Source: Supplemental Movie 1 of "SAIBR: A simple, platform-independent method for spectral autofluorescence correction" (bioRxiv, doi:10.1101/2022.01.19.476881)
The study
The authors present an image-correction method for live C. elegans embryos, whose own autofluorescence overlaps GFP. Autofluorescence is estimated from a red-shifted emission channel under 488 nm excitation and subtracted pixel by pixel; a three-channel version also accounts for bleedthrough from a red fluorophore.

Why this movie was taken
It tests the three-channel version on a dual-labelled early embryo expressing two polarity proteins, LGL-1::GFP (tagged at its own gene) and PAR-6::mCherry. Six panels show the same embryo: DIC (top left), PAR-6::mCh (top right), uncorrected GFP channel (RAW GFP, middle left), corrected GFP (SAIBR GFP, middle right), and merges with raw or corrected GFP (bottom left and right; GFP green, mCherry magenta). The raw GFP panel contains GFP plus autofluorescence; correction also adds pixel noise. The printed clock runs from 0 to 47 min over 48 frames, about 1 min apart. The scale bar's length is not stated.

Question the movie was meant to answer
Where are LGL-1 and PAR-6 relative to each other in the early embryo over time, and how does the GFP signal compare before and after correction?

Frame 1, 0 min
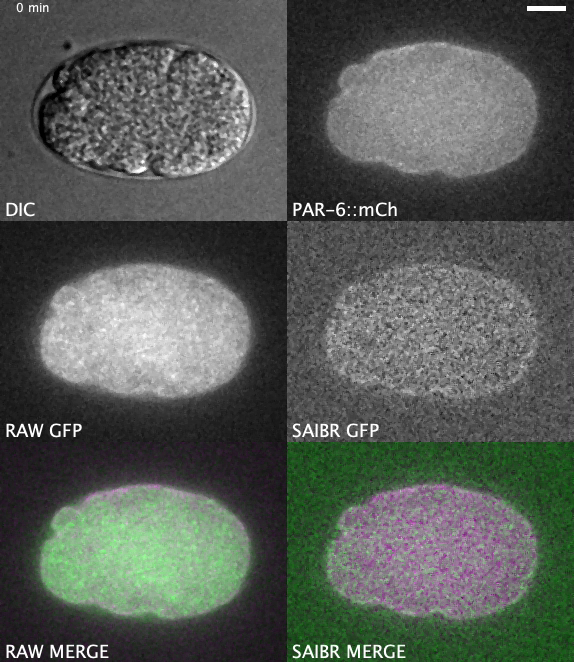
This is a one-cell C. elegans embryo, which must become polarised along its anterior-posterior axis so that its first division yields two unequal daughters with different fates. In other work, PAR-6 acts with the kinase PKC-3 (aPKC) and CDC-42 on the anterior membrane. PKC-3 phosphorylates LGL-1 and drives it off, so LGL-1 persists only posteriorly, where it helps PAR-2 keep the anterior proteins out. A cue from the sperm centrosomes starts the process, and actomyosin flow carries PAR-6 forward. The movie asks whether endogenous LGL-1, scarce enough to be masked by autofluorescence, occupies a zone complementary to PAR-6.

The actomyosin cortex is contracting now: the cell surface folds inward on both sides and bulges near one end, with no completed division. The far end is smoother, which may mark the future posterior, though one frame cannot settle this. PAR-6 lies in the cytoplasm and faintly along much of the cell edge, without a sharply bounded domain, so polarity is probably just beginning. Uncorrected GFP fills the cytoplasm, probably mostly autofluorescence; correction removes much of this and leaves a weak, noisy rim of apparent LGL-1 around the cell, with no convincing separation from PAR-6 yet.

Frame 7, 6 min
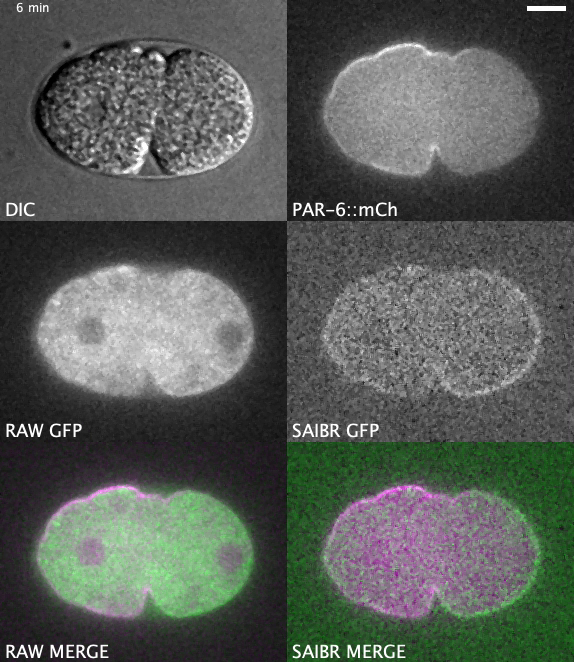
The zygote has polarised: PAR-6 is now concentrated on the membrane of the anterior half and low at the opposite end, confirming that the smoother end was posterior. Corrected LGL-1 gives its clearest rim posteriorly from about 3 min, a zone largely complementary to PAR-6, though a weak rim persists at the anterior tip. The uncorrected channel largely hides this pattern under cytoplasmic autofluorescence. PAR-6 was probably carried forward by cortical flow, with PKC-3 then displacing LGL-1 there.

The deep furrow, strongest on one side, is probably the pseudocleavage furrow, where the contractile anterior cortex meets the relaxed posterior cortex. It is unlikely to be cytokinesis: one pronucleus appears anteriorly by 1 min and another at the posterior pole by 3 min, probably maternal and paternal respectively, and they remain far apart with no spindle between them. Both exclude the autofluorescence, so they look dark. If this reading is right, the furrow should relax.

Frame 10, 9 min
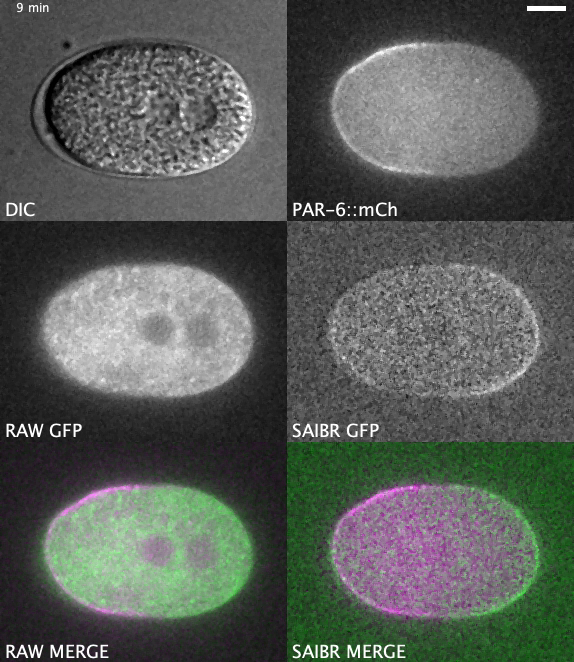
The pseudocleavage furrow has relaxed without dividing the cell, confirming the earlier reading. It first became two-sided, the shallower side deepening at 7 min as the other eased, then both sides receded at 8 min, and by 9 min the zygote is a smooth oval. Cortical contractility has probably fallen at the end of polarity establishment. PAR-6 nevertheless still ends near mid-cell, and corrected LGL-1 not only stays posterior but gets stronger there, its rim brightening by roughly half between 6 and 9 min, so the pattern does not depend on the furrow. Mutual exclusion, including PKC-3 acting on LGL-1, probably maintains it. The weak anterior LGL-1 rim is too noisy to tell residual protein from imperfect correction.

Meanwhile the pronuclei are meeting. The maternal one crept posteriorly until 8 min, then covered about two thirds of its path within the next minute, while the paternal one moved steadily off the posterior pole. They now lie close in the posterior half, still separated by a thin strip of cytoplasm. In other work, dynein pulls the maternal pronucleus along sperm-aster microtubules, and its late acceleration here fits capture by that aster, which is unlabelled.

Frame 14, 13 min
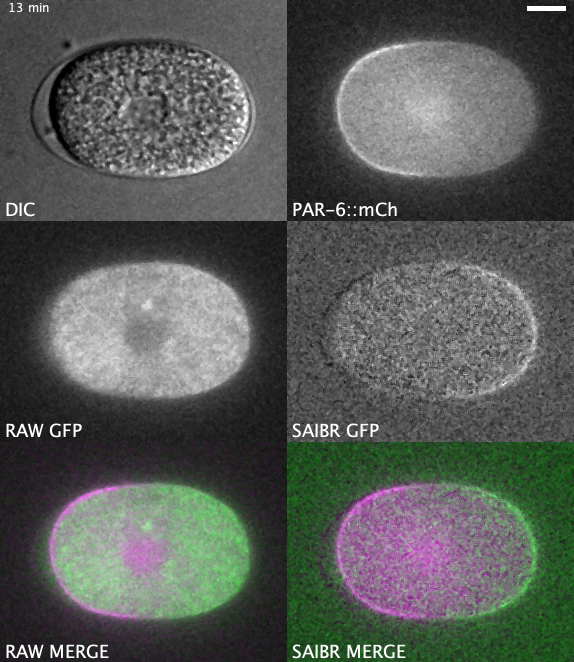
The zygote is centring its nuclei and probably entering mitosis. The pronuclei touch by 10 min, and the joined pair then moves quickly toward the anterior, coming close to mid-cell by 11 min and settling there by 12 min. In other work, dynein pulling on the sperm asters drives this centration while the complex rotates to align the future spindle. The centrosomes are unlabelled, so rotation cannot be confirmed.

By 13 min the pair has become one compact zone with a blurred nuclear outline, and PAR-6 has brightened there since 12 min, to about 15% above the surrounding cytoplasm. Until 11 min the pronuclei were no dimmer in PAR-6 than the cytoplasm, so they did not visibly exclude it. The rise therefore need not mean first entry: envelope breakdown could let more cytosol fill a space still free of granules, or PAR-6 could associate with the forming spindle.

Membrane polarity persists: PAR-6 covers the anterior half evenly, and corrected LGL-1 keeps its strong posterior rim. The anterior LGL-1 rim has faded although PAR-6 there has not, which argues against PAR-6 bleedthrough as its source, but a dark edge there suggests over-subtraction or misregistration, so its loss is uncertain.

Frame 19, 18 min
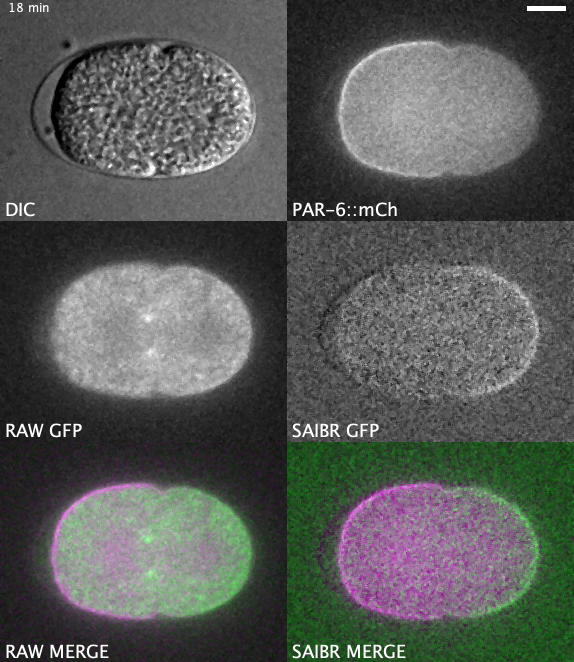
The zygote has gone through mitosis and is starting its first true cleavage. The granule-poor zone tilts at 14 min, then lengthens along the anterior-posterior axis by 15 to 16 min, as expected for an aligned spindle. By 17 to 18 min it has split into two separated zones, probably asters and segregating chromosomes in anaphase, though neither is labelled. Their midpoint lies slightly posterior of mid-cell. In other work, stronger posterior pulling on astral microtubules displaces the spindle this way.

A furrow appears on both sides at 18 min, between the two zones and slightly posterior, so this is cytokinesis, unlike the earlier pseudocleavage. It will probably give a larger anterior daughter. The two polarity zones are shifting as well. Posterior LGL-1 peaks at about 15 min and has lost about a fifth by 17 to 18 min, while PAR-6's edge moves back from 17 min, before a clear furrow. In other work, the posterior proteins PAR-1 and CHIN-1 leave the membrane at anaphase onset and PAR-6 spreads posteriorly as CDK-1 activity falls (PMC12632793); LGL-1 may follow the same cycle, though furrow flow could add to it. PAR-6's central haze has faded, probably as cytoplasm remixed. The bright raw-GFP spots near the midplane largely vanish after correction, so they are probably autofluorescent granules.

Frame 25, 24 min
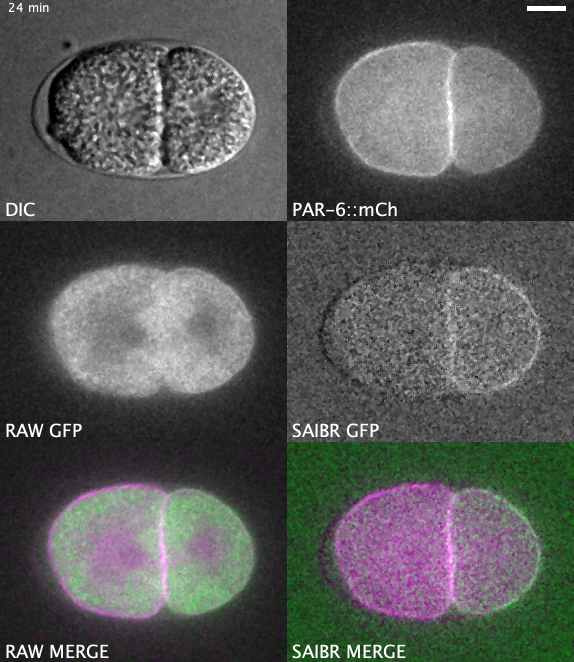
The zygote has completed its first cleavage, giving a larger anterior daughter, AB, and a smaller posterior one, P1, as the posteriorly displaced spindle predicted. The furrow closed unevenly: by 20 min one side had reached about mid-cell while the other had barely entered, and by 22 min a continuous boundary crossed the embryo. In other work, anillin and septins promote such one-sided closure. Granule-poor zones in both daughters then became more compact, probably as nuclei reformed.

The daughters inherited unequal polarity proteins. PAR-6 surrounds AB and is more abundant in its cytoplasm, whereas corrected LGL-1 outlines P1's outer membrane. PAR-6 lined the furrow as it advanced and is now brightest at the contact, while AB's outer rim has weakened. Two apposed membranes, seen edge-on, probably contribute to this brightness, perhaps with extra recruitment. LGL-1 also appears at the contact, probably on P1's side, but the membranes are unresolved and residual mCherry bleedthrough could contribute, so this overlap does not show coexistence on one membrane.

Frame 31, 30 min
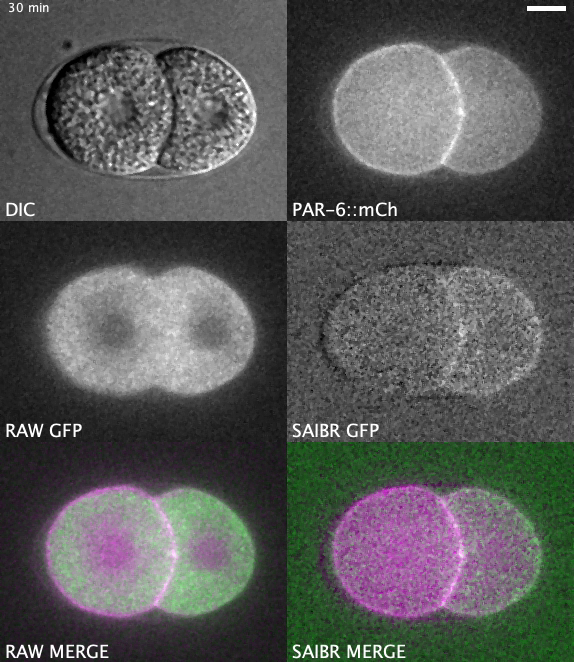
The daughters are probably preparing for their next divisions, with AB rounding up first. Their contact stays straight through 25 min, then bows steadily into P1 from 26 min, and by 30 min AB is almost circular, with notches deepened where the cells meet. A curve in this direction suggests higher pressure and cortical tension in AB. In other work, AB divides about two minutes before P1 (PMC7859328), so prophase rounding is a plausible cause. Both cells show clear granule-free zones, consistent with reformed, enlarged nuclei; no spindle or furrow is visible.

PAR-6 still encircles AB, with its strongest signal at the contact. P1's polarity meanwhile loosens and begins to recover. A faint PAR-6 rim appears on P1's outer membrane at 24 to 27 min, clearest at 26, while LGL-1 there falls by about a third to its lowest at 27 to 28 min; by 30 min LGL-1 has partly returned and PAR-6 is receding. In other work, PAR-6 loads onto the whole P1 membrane early in its cycle and clears at mitotic entry (PMC12632793), so P1 has probably started to repolarise. LGL-1 signal persists at the contact, where a bright spot in both channels leaves bleedthrough possible.

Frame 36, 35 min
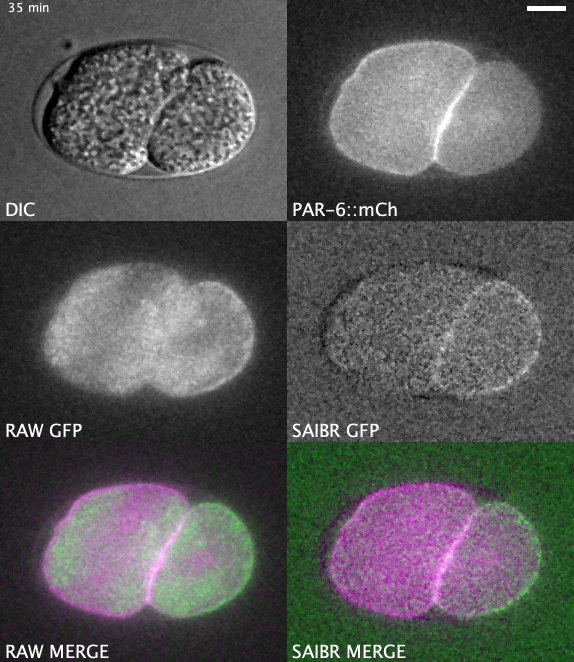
AB has gone through mitosis ahead of P1 and is now probably in anaphase, supporting the earlier reading of its rounding as mitotic. PAR-6 brightens in AB's nuclear zone from 31 min, peaking at 32, and in P1's from 33, peaking at 34. As in the zygote, the interphase nuclei were not visibly depleted of PAR-6, so this marks mitotic entry, probably envelope breakdown, about two minutes apart.

AB keeps its shape until 34 min, then within a minute elongates obliquely and tilts the contact, its leading side pushing posteriorly past P1. Proposed causes are a spindle lengthening inside the tight eggshell and, in other work, counter-rotating flows of AB's cortex (PMC7394549); neither is labelled here. The leading side would become ABp and mark dorsal. AB's outer anterior surface is indented, perhaps the start of cytokinesis, but the cell has not divided.

P1 has sharpened its own axis on entering mitosis. The faint PAR-6 rim has gone from its outer membrane by 32 min, and LGL-1 there rises to a peak at 34 min before easing at 35. PAR-6 remains strong at the AB-P1 contact, where P1 may be building its anterior domain, though the membranes remain unresolved and the weaker LGL-1 signal there is bleedthrough-prone.

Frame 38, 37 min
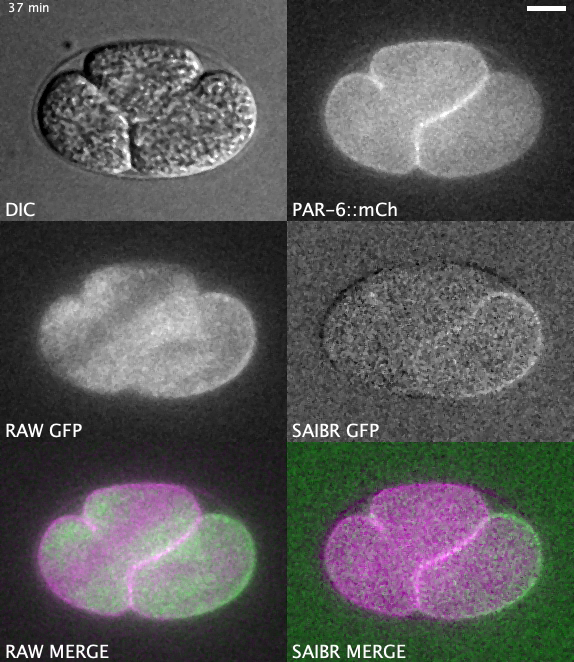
AB is dividing into ABa and ABp, confirming that the indentation seen earlier was its cytokinetic furrow. The furrow cuts deeply from the anterior-dorsal side by 36 min. By 37 min a DIC boundary runs from that notch almost to P1, crossing the oblique, granule-poor band that probably marks the spindle axis. PAR-6 lines only its outer part, so closure may be incomplete. A small corrected-GFP spot sits near the advancing furrow at 37 min and is also visible in raw GFP. As ABp pushes posteriorly, P1 extends anteriorly beneath it and their contact bends sharply, the start of the skewed, rhomboid packing. P1's lengthening fits anaphase, and its central PAR-6 haze has faded as the cytoplasm remixes, but no furrow is visible yet.

PAR-6 remains strong along the AB–P1 contact and lines both forming AB daughters. LGL-1 is clearest over P1's posterior and dorsal outer surface, from which PAR-6 is absent, so P1 keeps the axis it sharpened in mitosis. The contact LGL-1 signal looks weaker at 37 min only along the part facing ABa; that dip is small, PAR-6 dims there too, and so it does not show that LGL-1 has left P1's anterior membrane.

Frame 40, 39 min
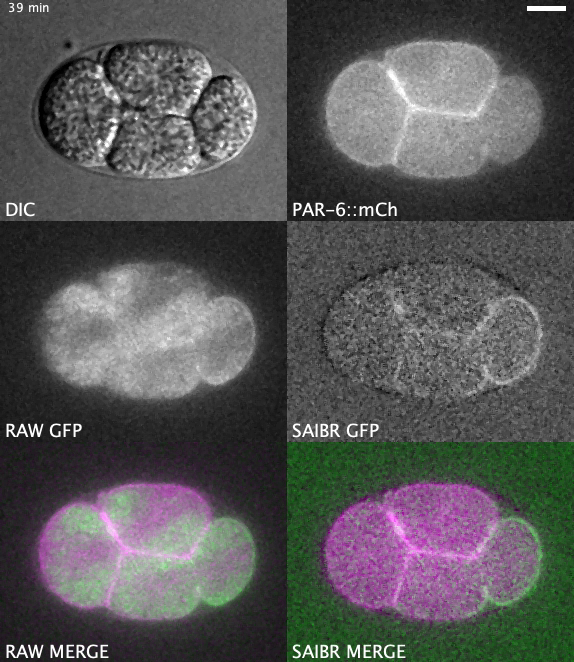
The embryo is reaching the four-cell stage as AB finishes cytokinesis and P1 divides. By 38 min PAR-6 lines the whole ABa-ABp boundary down to P1, so that furrow has probably closed. P1 is still one elongated cell then, indented between ABp's posterior edge and its own posterior end. By 39 min a DIC boundary separates larger EMS from smaller P2, with a ventral notch where the furrow cuts in. PAR-6 does not line the middle of this boundary, so closure is unconfirmed. The rhomboid packing is now set: ABp and EMS each touch the other three cells and meet across the middle, keeping ABa and P2 apart.

P1 has split its polarity proteins unequally. LGL-1 outlines P2, including the ventral notch, and is weak on EMS's outer surface; PAR-6 is brighter at the ABa, ABp and EMS contacts. This strongly supports P1's earlier repolarisation. LGL-1 signal along the P2-ABp contact probably belongs to P2's membrane. A weaker line along the ABp-EMS and ABa-EMS contacts could still be partly bleedthrough from the bright PAR-6 there. The spot on the ABa-ABp contact is too bright for that and shows in raw GFP; it was beside the furrow at 37 min, so it may be midbody material.

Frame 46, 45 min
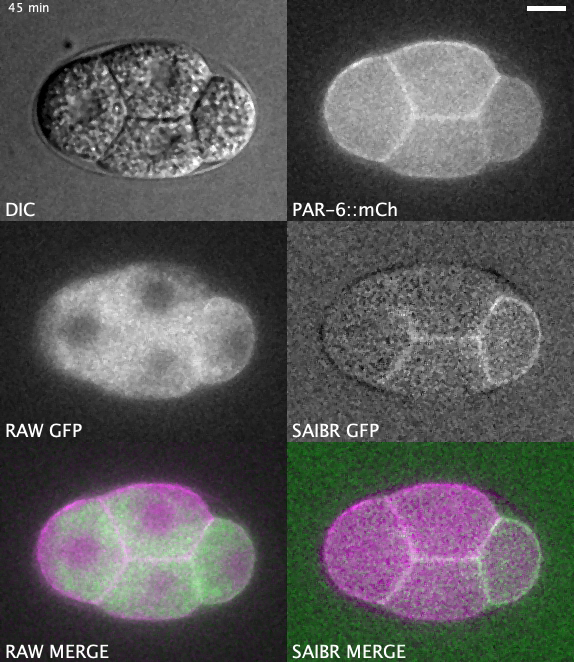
The embryo has settled into a four-cell interphase and seems to be starting inside-outside polarity. EMS and P2 are separated by a continuous boundary by about 40 min, which LGL-1 already lines, and P1's cytokinesis is probably complete. Round granule-poor zones reform, clearest in ABa and ABp by 43 to 44 min, then EMS and more weakly P2, consistent with AB's lead. The cells flatten together, and the ABa-ABp notch smooths out by 43 min, probably as mitotic tension falls and adhesion spreads.

PAR-6 at the ABa-ABp contact falls to about half by 45 min while the outer surfaces of both cells brighten. It also declines along ABp-EMS and ABa-EMS, where the corrected LGL-1 line persists through 43 min and then strengthens by about a third. The two signals now move in opposite directions, so bleedthrough cannot explain the rise. In other work, cadherin-recruited PAC-1 inactivates CDC-42 at contacts, restricting PAR-6 and PKC-3 to outer surfaces (PMC13015541); losing PKC-3 could let LGL-1 bind there. On P2, LGL-1 is brighter at the EMS and ABp contacts than on the outer surface, which has dimmed since 39 min as a faint PAR-6 rim appears there by 44 min. P2 may thus be loosening its polarity as P1 did early in its own cycle, or beginning to reverse it.

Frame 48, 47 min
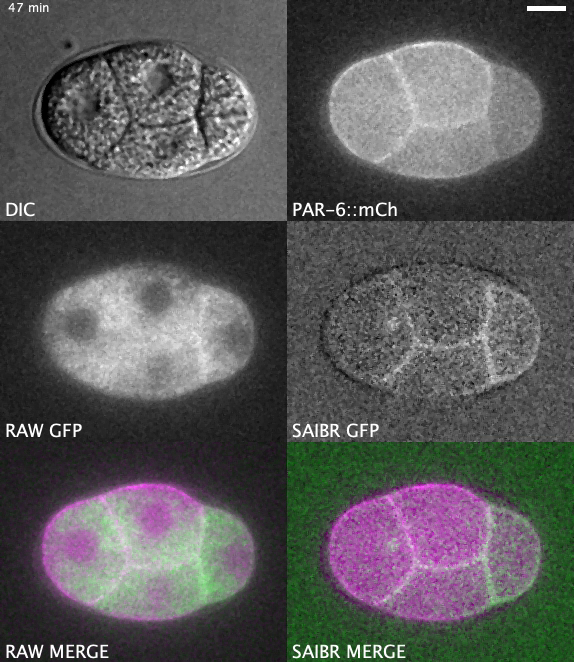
The four-cell embryo compacts further in interphase: P2 flattens against ABp and EMS. Its angled front becomes one nearly straight contact by 47 min, and its dorsal and ventral notches grow shallower, probably as post-mitotic tension falls and adhesion spreads. ABa and ABp keep distinct round nuclei without the PAR-6 brightening that would suggest envelope breakdown.

Corrected LGL-1 remains about twice as strong along P2's contacts with ABp and EMS as on P2's outer surface, with no clear change in either over these two minutes. The contact line, visible in raw GFP since about 40 min, persists while PAR-6 there fades, so bleedthrough is an unlikely explanation. In other work, a signal from EMS reverses P2's polarity, bringing posterior PAR proteins to its anterior contact and PAR-6 to the rear (PMC12632793). LGL-1's bias fits that, but it is equally strong beside ABp, and two apposed membranes would also look brighter than one. The ABp-EMS and ABa-EMS lines stay strong as PAR-6 there stays low. PAR-6 still favours AB-descendant outer surfaces, consistent with inside-outside polarity, although it remains at the ABa–ABp contact. The corrected-GFP spot now lies just inside ABa beside that contact, without PAR-6; it may be the contact spot seen earlier, taken in as a midbody remnant.

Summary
The embryo divides its membrane between PAR-6 and LGL-1, then passes that division unequally to its daughters. In other work, actomyosin flow carries PAR-6 anteriorly, and PKC-3 phosphorylates LGL-1 to displace it. At 0 min the zygote's cortex contracts without clear domains. By 6 min PAR-6 occupies the anterior and LGL-1 is clearest posteriorly, and this pattern outlasts the pseudocleavage furrow, which relaxes by 9 min. The pronuclei join by about 10 min and centre by 12 min, and a probable anaphase spindle precedes cytokinesis at 18 min. By 22 to 24 min larger AB carries most PAR-6, while LGL-1 outlines smaller P1. P1's outer membrane briefly gains faint PAR-6 and loses some LGL-1 (24 to 28 min), then sharpens again by 32 to 34 min. AB rounds up by 30 min and divides obliquely at 35 to 38 min. P1 follows at about 39 to 40 min, giving EMS and LGL-1-rich P2 in a rhomboid packing. From 40 to 47 min the cells compact, PAR-6 leaves inner contacts and becomes prominent on AB-descendant outer surfaces, and LGL-1 at inner contacts strengthens.

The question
The movie answers this partly. In the zygote the domains are largely complementary: PAR-6 anterior, LGL-1 posterior (6 to 18 min, LGL-1 strongest at 12 to 15 min). The asymmetry separates AB from P1 and marks P2 by 39 min, but complementarity weakens in P1 at 24 to 28 min and apparently in P2 from 43 min. Overlap at cell contacts is unresolved, because two membranes lie together and mCherry bleedthrough may remain.

Before correction, cytoplasmic autofluorescence largely hides LGL-1, though its strongest posterior and P2 edges are faintly visible (34 to 37 min, and from 40 min). Correction reveals the rim but adds noise, and a dark halo that deepens around the anterior from about 12 min suggests over-subtraction or misregistration. Without a GFP-free control, weak LGL-1 cannot be quantified absolutely.

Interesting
1. Posterior LGL-1 rises and falls with the cell cycle: it peaks at 15 min, is lowest at 27 to 28 min with faint PAR-6 on P1's outer membrane, and peaks again at 34 min. PAR-1 and CHIN-1 follow CDK-1 this way (PMC12632793), so LGL-1 may too. The trend is fairly certain in this one embryo; the cause is a guess. Inhibit CDK-1 acutely and follow LGL-1 beside a chromosome marker.

2. LGL-1 signal along ABp-EMS and ABa-EMS, present from 38 min, strengthens at 45 to 47 min as PAR-6 there falls by up to half. It may be entering somatic inner membranes as PAR-6 and PKC-3 move outward. The late rise is hard to explain by bleedthrough, but its source cell is unknown. Deplete PAC-1, and process a PAR-6::mCherry embryo lacking GFP identically.

3. P2's LGL-1 is stronger at its ABp and EMS contacts than on its outer rim from about 40 min, and the rim dims by 43 min as faint PAR-6 appears. This could be early-cycle loosening or polarity reversal; doubled membranes also contribute. Image PAR-2 alongside LGL-1 in mes-1 mutants, and label LGL-1 only in P2.

4. PAR-6 brightens centrally in the zygote (12 to 14 min), then in AB (peak 32 min) before P1 (peak 34 min). Interphase nuclei were not visibly depleted of PAR-6, so cytosol filling a granule-free space or spindle association fits as well as new entry. Add envelope and tubulin markers, and compare free mCherry.

